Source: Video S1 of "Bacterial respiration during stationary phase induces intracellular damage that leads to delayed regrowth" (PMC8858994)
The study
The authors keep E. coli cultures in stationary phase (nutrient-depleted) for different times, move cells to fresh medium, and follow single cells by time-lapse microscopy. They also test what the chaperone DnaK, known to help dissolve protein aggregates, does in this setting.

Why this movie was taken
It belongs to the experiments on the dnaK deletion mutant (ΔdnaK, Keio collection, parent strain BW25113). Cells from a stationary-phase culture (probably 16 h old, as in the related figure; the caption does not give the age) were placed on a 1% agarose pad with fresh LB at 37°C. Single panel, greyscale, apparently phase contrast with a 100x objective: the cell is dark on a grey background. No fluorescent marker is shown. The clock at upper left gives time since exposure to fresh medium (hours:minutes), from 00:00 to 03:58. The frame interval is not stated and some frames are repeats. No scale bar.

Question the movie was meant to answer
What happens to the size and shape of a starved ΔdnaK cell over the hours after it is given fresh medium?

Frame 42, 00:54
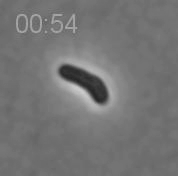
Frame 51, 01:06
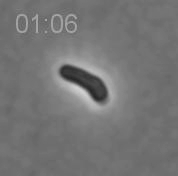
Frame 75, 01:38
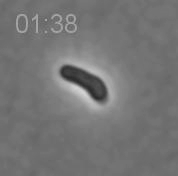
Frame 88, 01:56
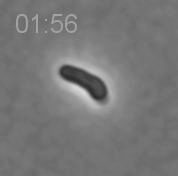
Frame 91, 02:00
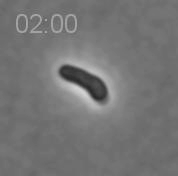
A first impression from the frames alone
A grey cap opens at one pole only, lasts more than an hour and shrinks stepwise. Seen: from about 01:00 the dark edge draws back from a fainter outer limit at this pole, and no comparable cap appears at the other pole. The cap persists through short focus flicker and becomes thin by 02:18. Known: in other work, starved E. coli cytoplasm can shrink from one pole, widening the periplasm, and re-expand before growth. Inference: this could be a transient retraction of the inner membrane after nutrients return, which would be unexpected timing. The strongest alternative is one end tilting out of focus, because shortening goes with paling (water loss alone should darken the cell), and refocusing at 02:20 to 02:22 restores length and darkness at once.

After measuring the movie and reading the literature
Shrinking mutant cell shows grey cap at one end
In one starved E. coli cell lacking the chaperone DnaK, the whole cell shortens reversibly after it gets fresh food and a grey cap appears at one end for over an hour, but the movie cannot tell whether the cell's inner body pulled away there or that end tilted out of focus.

The evidence is one cell in one movie. The needed tests of a membrane gap, a z-stack and compartment markers, do not exist here, and the test I could run did not separate a gap from a lifted end.

What is seen is firm. The starved ΔdnaK cell lengthens for about 40 minutes in fresh medium, then shortens and pales together, stays short for about an hour, and lengthens again. While it is short, a grey cap lies outside the dark end at the bent pole only. The bent edge is at least a quarter less steep than the other in 43 of 43 distinct images of frames 51-105, and in none of 22 before frame 33 or 53 after the refocus. The cap opens and begins to close gradually; it does not shrink stepwise, but its last part disappears across the blurred 02:20 frame.

The first reader missed that both ends retract, 2-3 px each: outer length falls 8%, the dark body 14%. Blur cannot do this, and simulated tilt alone leaves the far dark edge within 0.7 px. So the shortening is very probably real. It is also what the source reports, as 'cycles of expansion and shrinking'.

The cause of the cap is undecided. A shortened rod with a low-density polar gap fits the large retreat of the dark end. A shortened rod with one end lifted fits the edge softness and the small retreat of the outer limit equally well or better. Against a gap: the cell pales and its halo brightens, though water loss should darken it; the cap follows brightness flicker; and it vanishes at the refocus. Against tilt: about half the recovery precedes the refocus, the outer limit and far pole ignore the flicker, and the far pole moves out at the refocus without changing sharpness. Width falls 4% or 9% depending on the edge measure, so it is not strictly constant.

Turgor loss is an inference from size: osmotic shock shortens E. coli walls by about 10% and shows bays in phase contrast, and detachment then occurs mainly at poles. The closest title, on cytoplasm shrinkage in starvation, could not be opened.

Fig. 3, Fig. 4, the graphical abstract and the full supplement text show no such cap. What might be new is small: one ΔdnaK cell whose published shrinking may include a one-ended gap. It is a lead for a z-stack with inner-membrane and periplasmic markers, not a finding.

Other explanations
(1) Lifted or tilted end plus focus, with real shortening: about 0.45. For: a check fits; a 0.3 µm focus shift removes the simulated asymmetry, as the cap vanished at the 02:20-02:22 refocus; the cap follows brightness flicker; the bent arm pales more. Against: outer limit and far pole ignore the flicker; the cap starts closing before the refocus; the far pole also jumps out about 1.4 px at the refocus while its steepness stays near 24, which the simulated refocus does not give.
(2) Cytoplasm retraction at one pole: about 0.42. For: sharp rounded dark end inside a fainter limit; large dark-edge shift. Against: paling, where water loss should darken; sudden end at the refocus; predicted bent outer shift is too large.
(3) Tilt or focus alone, with no real shortening: about 0.05. Tilt alone leaves the far dark edge within 0.7 px in all runs; it moved over 2 px.
(4) Leakage and resealing: about 0.05. Explains paling; but inner grey returns to about 41. Leaked cells can stay phase dark.
(5) Debris or codec ghost: about 0.03. The cap changes smoothly for over 80 min and leaves no residue.
Background texture could not decide focus: frames 26-32 resemble before and after the refocus equally, 0.960 and 0.962.

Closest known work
Nearest opened: PMC8418109: hyperosmotic shock shortens the E. coli wall about 10% and shows plasmolysis bays in phase contrast. Same size of shortening and similar look; differs in that the shock is imposed.
PMC8858994 (source, opened): same cell; reports growth-shrink cycles, not the cap.
PMC3325977 (opened): after sucrose shock the inner membrane detaches mostly at poles; volume recovers over 15-20 min to hours. Same geometry, imposed shock.
PMC8386018 (opened): tip plasmolysis in BW25113 envelope mutants by electron microscopy; static, other genes.
PMC3869158 (opened): leakage after osmotic downshock; different outcome.
Not opened: Shi et al. 2021 'Starvation induces shrinkage of the bacterial cytoplasm' (PMC8214708 not in the open collection), known here only through a citation in PMC9728487 (opened). It may already cover retraction and recovery.
Left as new if the cap is a gap: its occurrence in one ΔdnaK cell after nutrients return, beside the published shrinking. Searches found no match.

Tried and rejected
My earlier view that simulation favours a gap over tilt is withdrawn: it compared tilt without shortening; adding shortening removes most of the difference. Simple blur or contrast loss as cause of the shortening: rejected. 'Stepwise' closure: rejected. Background texture as focus gauge: uninformative. First simulation had the wrong phase sign and was discarded. The simulations use a straight or one-arm-lifted rod, assumed optics and an assumed 0.066 µm pixel (no scale bar), any lower density was put in by hand, and they do not reproduce dark rim, paling or halo. The level-80 edge fails in a few frames (spikes), so steepest-edge positions were used.

